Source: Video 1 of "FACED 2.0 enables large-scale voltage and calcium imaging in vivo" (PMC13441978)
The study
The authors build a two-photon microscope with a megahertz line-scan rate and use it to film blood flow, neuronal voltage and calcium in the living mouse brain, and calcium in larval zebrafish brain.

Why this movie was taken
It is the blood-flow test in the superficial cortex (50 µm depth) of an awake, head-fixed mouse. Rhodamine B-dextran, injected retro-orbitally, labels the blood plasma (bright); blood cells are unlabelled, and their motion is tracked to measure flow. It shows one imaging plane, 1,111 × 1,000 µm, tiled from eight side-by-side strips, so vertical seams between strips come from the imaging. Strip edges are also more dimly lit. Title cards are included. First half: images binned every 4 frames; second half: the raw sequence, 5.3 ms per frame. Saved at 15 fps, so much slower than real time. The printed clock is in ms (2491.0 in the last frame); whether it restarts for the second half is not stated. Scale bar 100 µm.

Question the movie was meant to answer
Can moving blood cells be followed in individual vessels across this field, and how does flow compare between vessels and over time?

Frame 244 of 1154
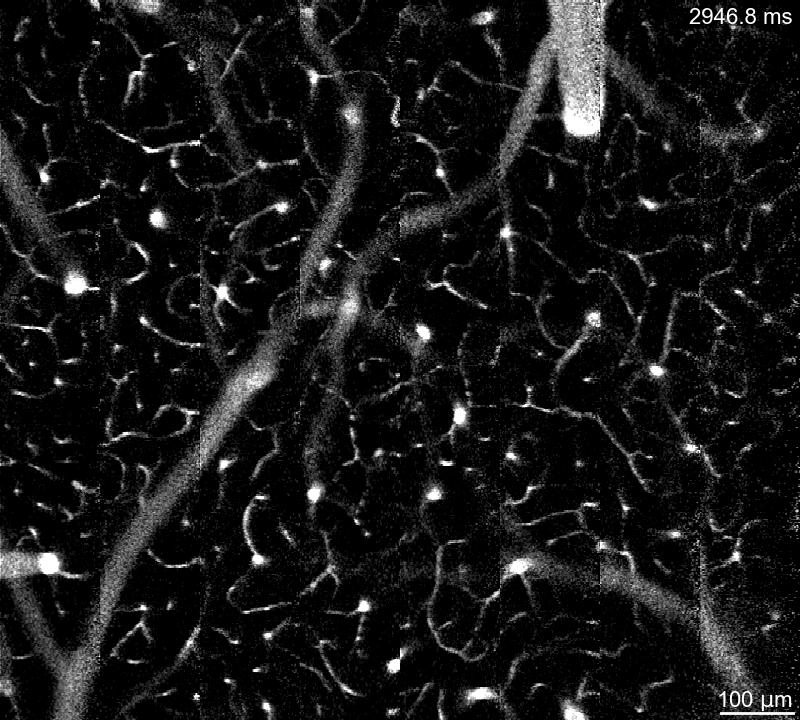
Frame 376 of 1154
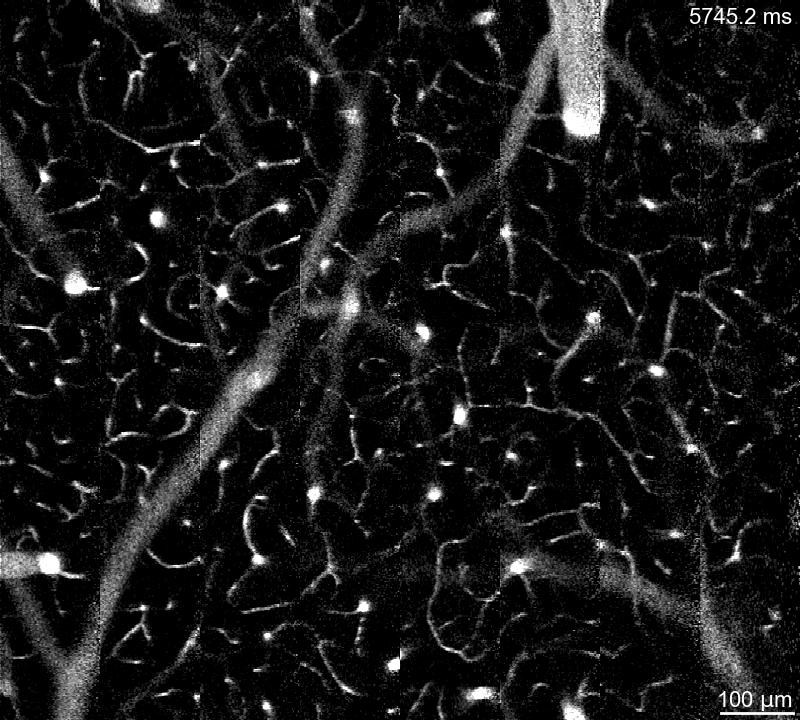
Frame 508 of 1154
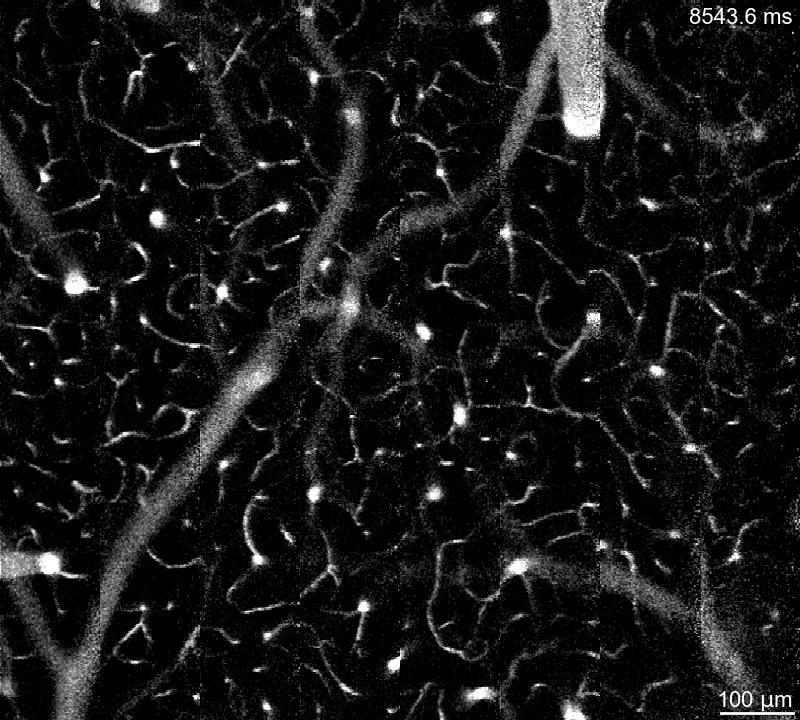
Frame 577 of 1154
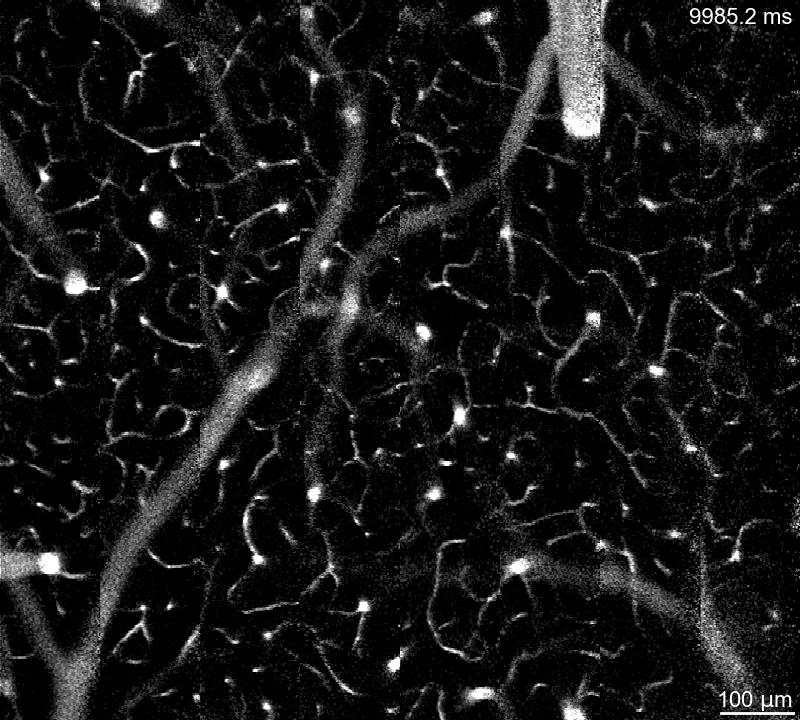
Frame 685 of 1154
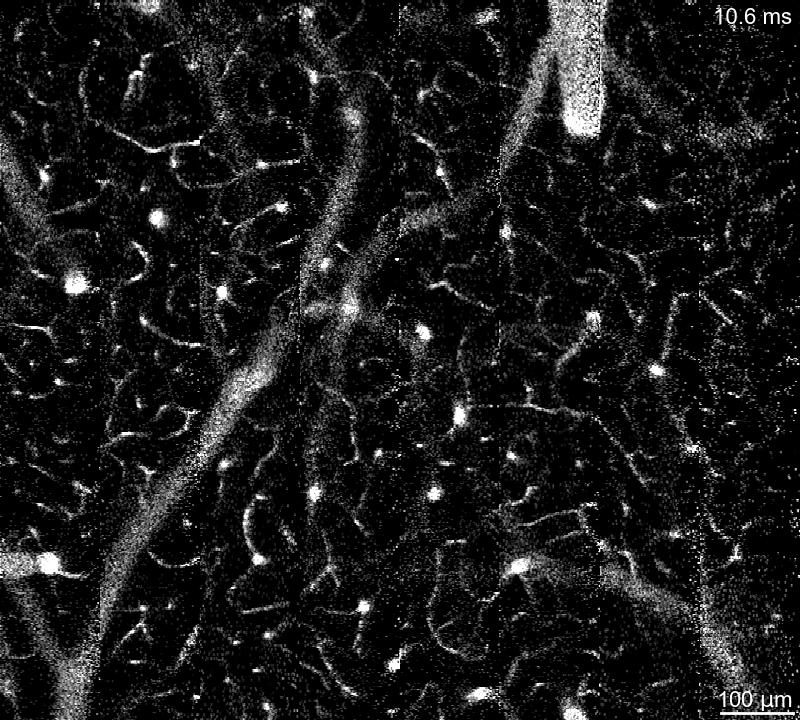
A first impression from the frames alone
One fork is repeatedly obstructed: each time the sister arm crawls first and is released once the body enters the lower arm. In the notes a dark body reaches this fork twice, at about 1.7 s and 4.0 s. Both times cells in the upper arm crawl beforehand and speed up after the body leaves the fork. The first body passes through; the second stays just beyond the fork for more than 5 s. This suggests the obstruction acts first on the shared inlet and then on one daughter, so a single cell steers blood between branches. White cells blocking capillaries are known, but the order (both arms held back, then one lost and the other rescued) is rarely seen with both arms in view. The same entrance catching twice in 10 s hints at a geometric or adhesive hotspot. Cell identity is a guess.

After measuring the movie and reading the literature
Two stuck cells reroute flow at one fork
In a living mouse brain, two slow dark cells came one after the other to one capillary fork; both times the cells in one branch crawled until the body left the fork into the other branch, and the second body was still parked there when the 10-second clip ended.

Some tests this claim needs cannot be made here: the cells are unlabelled, there is no depth stack, and flow in the lower arm could not be measured, so conservation of flux at the fork is untested.

What is seen is still clear. A capillary in the awake mouse cortex splits into an upper and a lower arm. In ten seconds two dark bodies that fill the lumen come down the inlet, cross the fork and enter the lower arm. In 2 of 2 passages the upper arm crawls first and is released as the body clears the fork. Its cells run at about 0.45 mm/s, fall to 0.03-0.05 mm/s, and recover to 0.56 mm/s at 1.87 s, about 50 ms after body 1 crosses. In the second event they crawl at 0.04-0.07 mm/s until 4.18 s and are released by 4.26 s. Inlet cells crawl at the same times. Scoring every capillary segment for crawling in both epochs but not between, the upper arm ranks first of 403, at 0.47 against 0.13 for the next. A general fall in perfusion is therefore unlikely.

Three things speak against the simplest story. The slowing starts 0.6-0.9 s before a body is visible, so its position then is inferred. The upper arm speeds up briefly while body 1 is still in the inlet. Crawling in the lower arm is seen in only 1 of 2 events.

The first reader said body 1 passes through. I cannot confirm that. As it reaches the far visible end of the arm, that end darkens over 2.27-2.44 s and stays dark, and the near part of the arm loses texture to a level like that when body 2 is parked. Lodging is likelier than not (60%), but texture partly returns in the far part later, and the vessel dives near a seam. Body 2, about 10 µm long, stops at the arm's mouth until the clip ends. The upper arm then reads about 0.78 mm/s, at coarse sampling only. A sticky fork is not supported: 1 of 2 bodies stopped there. A leukocyte is likeliest by size and pace.

The paper does not mention the event, and its speed map paints all three limbs as flowing over a longer recording. Extended Data Fig. 6 shows another field. White-cell stalls and rerouting are known or predicted, and neutrophil pairs usually, not always, split at forks. What is left is one well-timed case with the sister arm in view. The full recording, white-cell labels and a stack would settle it.

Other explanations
1. Upstream pressure drop or vasomotion, with the bodies as passengers. For: slowing precedes the visible body by 0.6-0.9 s. Against: release as the body clears the fork, 2 of 2; 1 of 403 segments affected. About 7%.
2. Red-cell aggregate or microthrombus rather than white cell. For: no label. Against: compact body about 10 µm, steady slow transit. About 20%, identity only; the flow result is unchanged.
3. Body 1 passed on below the plane, and the lower arm stayed open (fast cells blurred, or plasma only) until body 2. For: the arm dives near the dim seam at x = 500; distal dimming began before body 1; texture test weak; Fig. 1e paints the arm as flowing. Against: lasting step as body 1 reaches the end; proximal texture then matches the later plugged state. About 35%.
4. Imaging artefact or splice. Against: raw and binned halves agree, local, no repeated frames. Under 2%.
5. Geometric or adhesive hotspot at the fork. Against as stated: 1 of 2 bodies stopped there; body 1 crossed without stopping. A narrow spot at or before the inlet bend remains possible, unresolved. About 25%.

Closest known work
Nearest, opened in passages: PMC7220926. Consecutive neutrophils at capillary forks in liver and lymph node take alternate branches in 23 of 32 pairs; the first raises resistance. Same: two cells in succession at a fork. Differs: crawling chemotactic cells, no sister-branch red-cell speed in the passages read. Here 1 of 1 pair enters the same arm, which with 9 of 32 there is no contradiction.
PMC9191662 (opened, passages; same group, FACED 1.0): red-cell flux and speed at two diverging cortical forks, one daughter plasma-only; no plug in the passages read.
PMC8421069 (opened, passages): simulated single-capillary occlusion reduces flow up- and downstream and redistributes it; steady state.
PMC12340613 (opened, passages): in vivo stalls; a few other capillaries rise or fall in flux, attributed to redistribution.
PMC10495839 (opened, passages): stall rates; network effects only predicted.
PMC11537984 (opened, passages): neutrophils larger than the lumen stall near pericyte somata in AD mice.
PMC13334891 (review, opened, passages): recurrent stalls and neighbour effects.
PMC8962364, PMC6516827 (opened, passages): leukocyte plugging as a stall cause; retinal single-cell flow; no such sequence found there.
PMC6750893 (not opened): well-balanced bifurcations.
Left as new: the time-resolved order (inlet crawl, release as the body clears the fork) with the sister arm in view.

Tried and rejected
Global slowing: rejected, 1 of 403 segments; five hand-picked controls agree (0.07 or less in the crawl windows). Repeated frames: none. Diameter change: FWHM of upper arm 4.1-4.4 µm, lower 4.8-5.6 µm, no step at release. Alias: a 3 mm/s fit in two raw windows was dropped for a restricted sliding fit. The binned fit gives 0.475 mm/s against 0.5 in raw after event 1, but 0.78 has no raw check. Lower-arm speed: no usable peak. Red-cell absence by texture: only weakly discriminating, so the earlier claim of no red-cell traffic in the whole arm is withdrawn. A spot at (389,304) that dims and recovers was not pursued.

